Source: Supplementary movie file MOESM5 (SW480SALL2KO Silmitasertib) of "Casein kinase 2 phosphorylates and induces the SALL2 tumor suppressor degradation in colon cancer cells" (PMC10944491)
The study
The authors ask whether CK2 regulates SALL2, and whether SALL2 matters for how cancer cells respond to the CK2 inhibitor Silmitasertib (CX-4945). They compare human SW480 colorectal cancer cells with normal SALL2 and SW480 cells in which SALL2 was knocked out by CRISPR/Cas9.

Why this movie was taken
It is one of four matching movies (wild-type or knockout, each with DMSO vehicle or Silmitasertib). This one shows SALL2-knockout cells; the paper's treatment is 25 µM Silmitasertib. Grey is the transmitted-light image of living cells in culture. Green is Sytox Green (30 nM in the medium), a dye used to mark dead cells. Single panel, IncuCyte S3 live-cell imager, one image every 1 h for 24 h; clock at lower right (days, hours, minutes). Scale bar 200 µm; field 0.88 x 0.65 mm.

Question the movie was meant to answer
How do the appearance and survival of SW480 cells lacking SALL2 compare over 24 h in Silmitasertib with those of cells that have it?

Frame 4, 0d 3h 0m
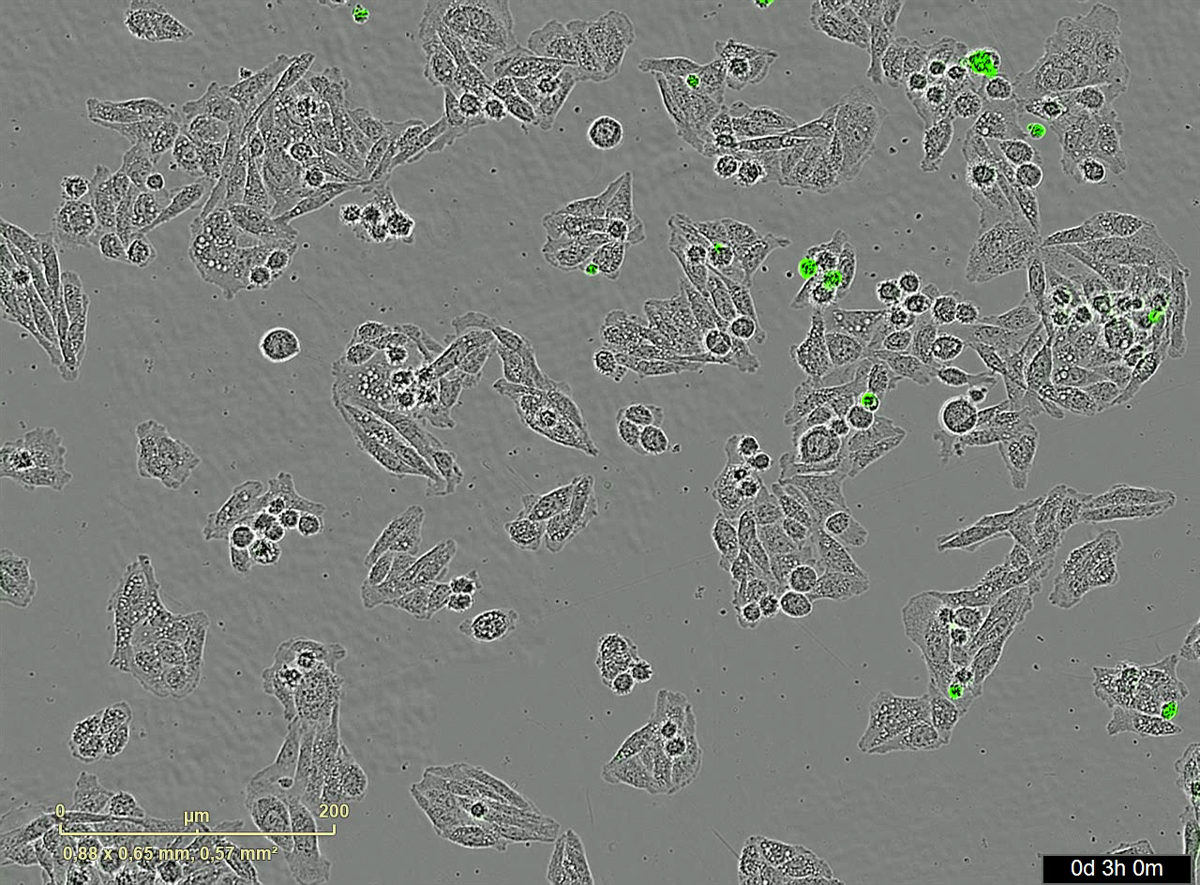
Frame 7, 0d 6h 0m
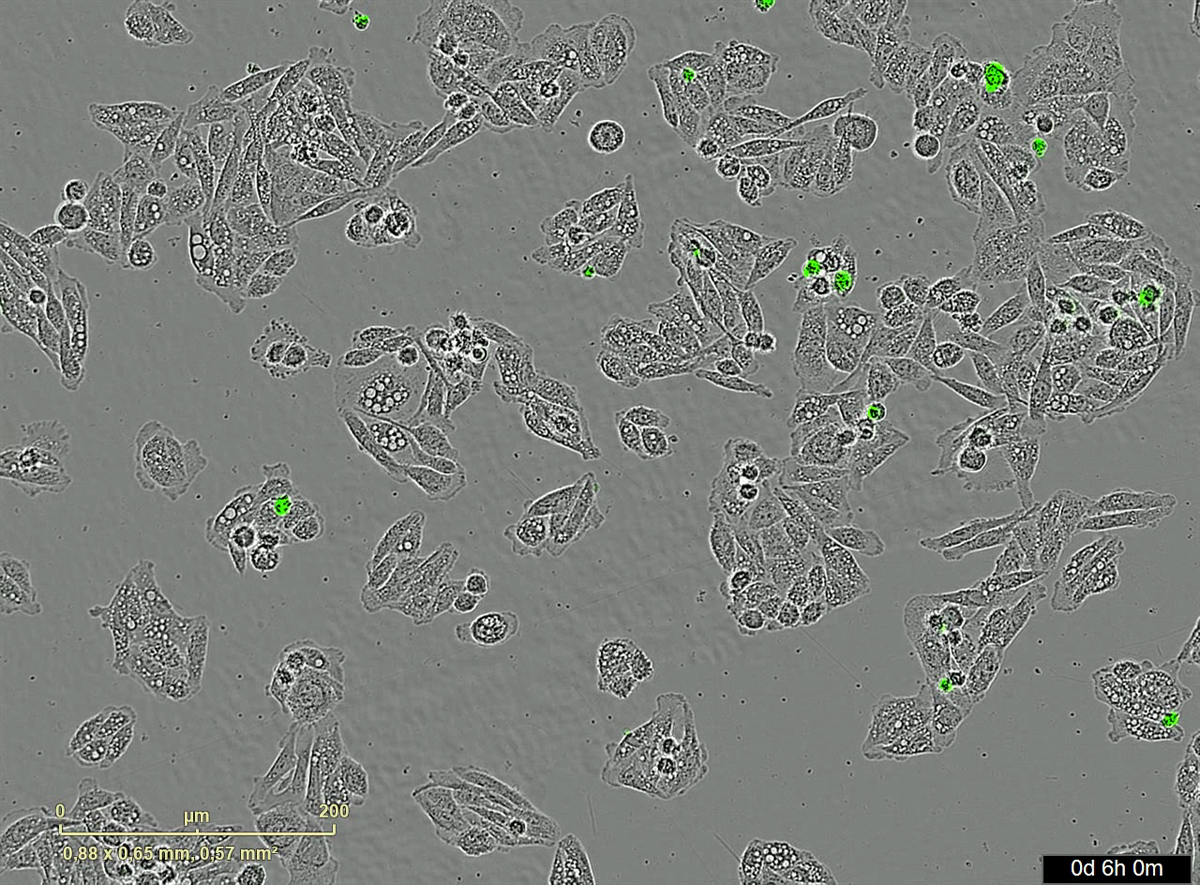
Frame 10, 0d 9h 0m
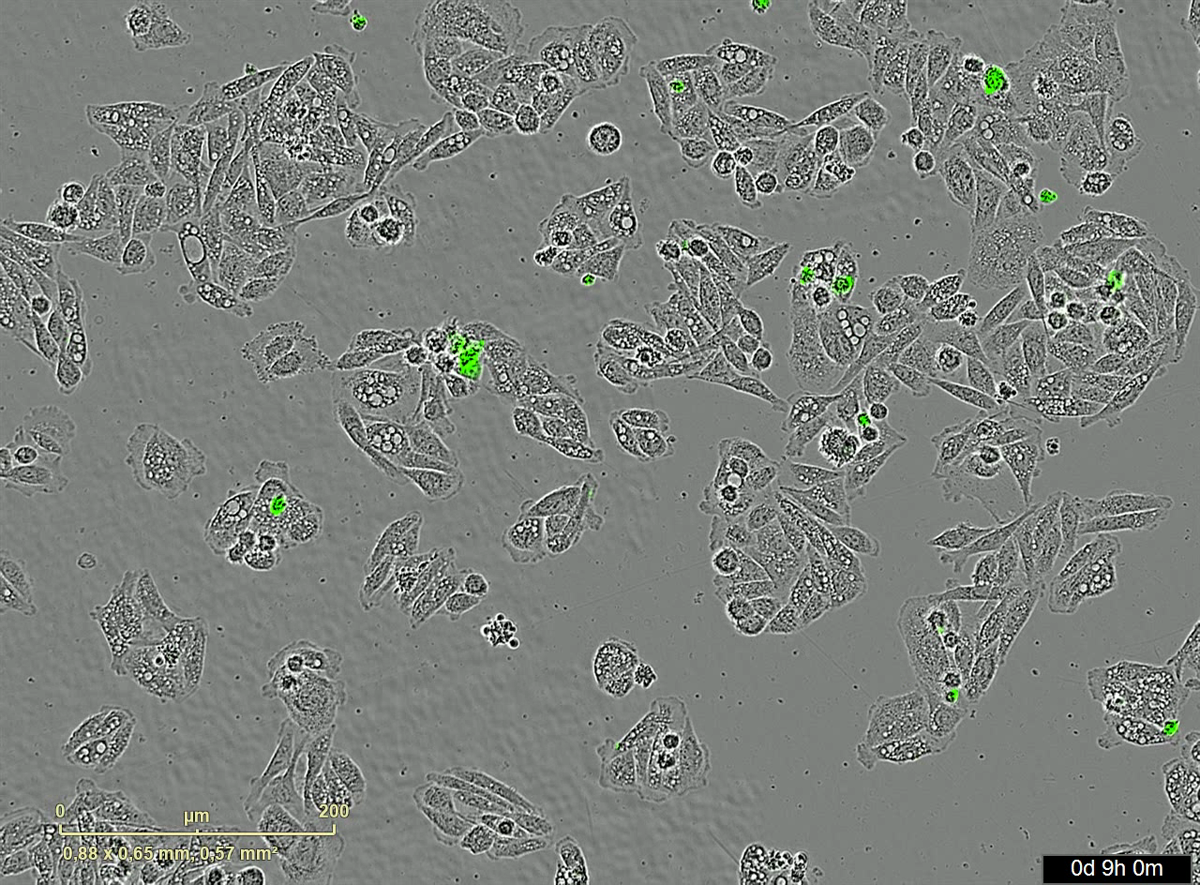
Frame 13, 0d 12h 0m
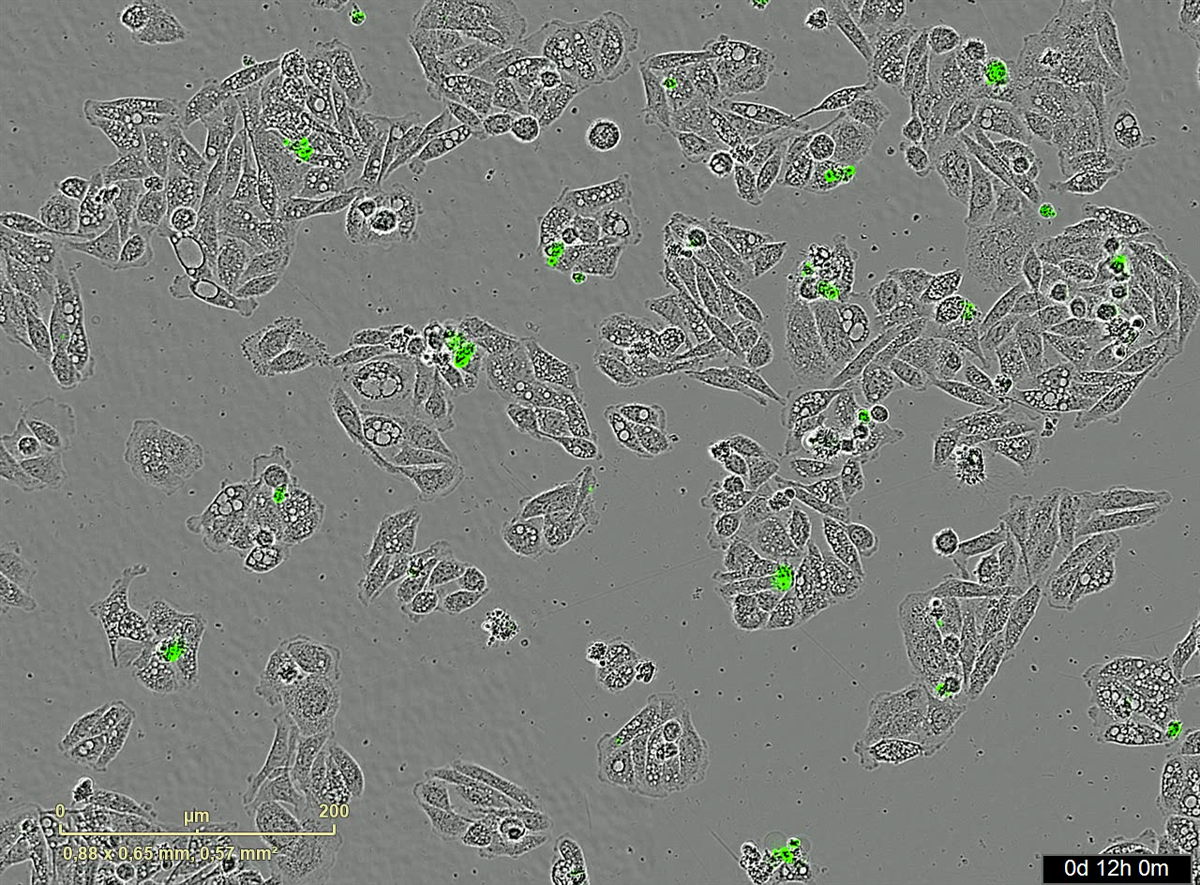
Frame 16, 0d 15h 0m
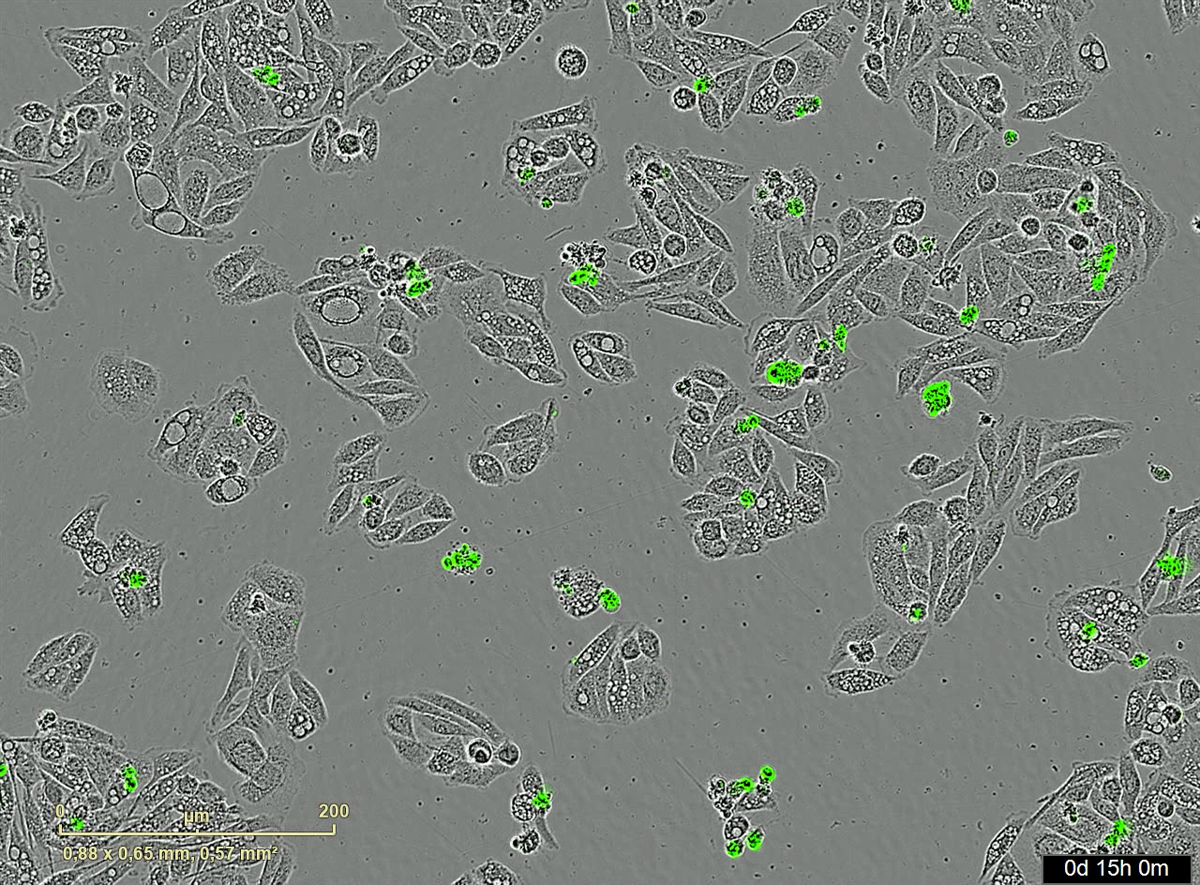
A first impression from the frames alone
A cell that divides in the drug appears to die soon after, at or near its own division site. Seen: a spindle cell rounds into a large sphere by 2-3 h and is two touching cells at 5 h, which begin spreading at 6-8 h. At 9-10 h a round body sits on the same spot; by 11 h it is a large spiky blebbing ball, and at 14 h it becomes one of the largest Sytox bodies in the field. The notes record the division and the death but do not link them. Inference: one daughter, or both if they re-fused after failed cytokinesis, died about 6 h after mitosis. A flat neighbour remains, so fates of sisters may differ. CK2 has established roles in mitosis, and CX-4945 also hits other kinases such as CLKs, so division in drug could create damage that kills in the next G1.

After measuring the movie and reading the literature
A cell divides in drug, then dies nearby
In a cancer cell culture treated with a kinase-blocking drug, one of three cells seen to divide was followed about five hours later by the blistering death of a cell on that spot, most likely a daughter, while the other two divisions left four daughters that were all alive at 24 hours.

First, what is missing: no comparison of death rates in divided and undivided cells, no blind scoring of faulty division, and no minute-scale track of the sister. Hourly unlabelled images of a few events cannot supply them, so cause is untested.

The reader linked a division to a later death at the same spot. At full size the link holds for this one cell. A spindle-shaped cell at the free edge of the right-hand island rounds at 2-3 h and is two unequal bodies at 5 h. The larger lower body spreads a wide, almost vacuole-free lamella. The small dark body beside it moves over the nucleus by 9 h, and at 10 h one concentric round structure is left. At 11 h the whole flat cell has collapsed into a blebbing ball. Sytox becomes strong only at 14 h, when this is the second-largest green body in the field. Death by shape is thus 5-6 h after division. Drift and the one stage jump do not affect the track. The dark body may be the sister, re-fused or engulfed, or debris.

The broader claim, that dividing in the drug kills, fails as a rule: 2 of 3 divisions found in this movie gave four daughters, all flat and unstained at 24 h. A large cell never seen to divide blebbed at 9 h and stained at 14 h like the target. With about 37% dead by 24 h in the paper's plot, one death among six daughters needs no special cause.

A narrower reading survives as a lead. In the wild-type movie with drug, one large sphere split three ways at 3 h, mostly rejoined by 4 h, spread as a giant vacuole-poor cell and blebbed at 11 h; a second, whose division is unclear, blebbed at 8 h. An isolated DMSO knockout division kept both daughters over the frames followed. Large DMSO cells were not seen to die, though not all were tracked. Faulty division, large size in the drug, or chance could each explain this.

The paper reports bulk death and vacuoles, not division history, in what I read; Supplementary Fig. 8 was not opened as an image. Earlier work has G2/M arrest in SW480 with this drug, and CK2-inhibited neuroblastoma cells failing cytokinesis and dying. This is a real event and, at most, a new case of a known kind. The decisive test is 5-10 min imaging with histone and membrane markers, scoring fate by clean, faulty or no division in both genotypes and in DMSO.

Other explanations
1. Coincidence: the drug kills regardless of division. About 50%, not excluded. For: 4 of 6 daughters survive; the undivided cell shows the same blebbing and the same Sytox hour; the paper plots about 37% dead by 24 h in this condition and about 50% in wild type. 2. Large, perhaps polyploid, cells are the sensitive class and division is incidental. About 20%. For: fitted radii 16-18 px for the target, the undivided cell and both wild-type cells, against 14-15 px for the two cleanly dividing ones. Against or qualifying: target and clean sphere overlap within a pixel (16 against 15); DMSO knockout cells of 17-18 px were not seen to die, so size alone is not enough. 3. The dark body is debris and the true sister is the flat cell at the left, which appears to survive. About 40% on the sister's identity. Against: that cell has small vacuoles, unlike the clean daughters, and it could be a neighbour. 4. The blebbing body is an unrelated neighbour. About 10%: the flat cell vanishes as the ball forms. 5. Methuosis. About 5% for this cell: almost no vacuoles before death.

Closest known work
Nearest: PMC12868639 (opened, passages): neuroblastoma cells given the CK2 inhibitor CK2-TN03, imaged every 5 min with a DNA dye, stall in mitosis, or reach telophase, fail cytokinesis and die. Same: faulty division under CK2 inhibition, then death. Different: another compound and cell type, a long erratic arrest rather than about 5 h of spreading before blebbing, and properly counted. Left as new: only the single-cell sequence in SW480 with Silmitasertib. PMC6347595 (opened, passages): 25 uM silmitasertib gives G2/M arrest, including in SW480, and methuosis-like death; no daughter fates in the passages read. PMC5702644 (opened, passages): CK2 substrates in mitosis; no daughter fates in the passages read. PMC6162756 (listing only): methuosis in cholangiocarcinoma. PMC6721694 and PMC4891019 (listings only): multipolar division or cytokinesis regression after other stresses.

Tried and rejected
Sytox onset as time of death: rejected, because blebbing precedes strong signal by about 3 h in the target and about 5 h in the undivided cell. Stage drift or splice as the cause: rejected. General rule that division in drug kills: rejected by 2 of 3 divisions with 4 live daughters. Large size alone: weakened by large DMSO cells not seen to die. Unrelated neighbour: unlikely. Ring-detector counts as a division rate: not used, since it misses divisions and also fires on floating cells, corpses and vacuolated cells. Sister's identity by counting neighbours: ambiguous.

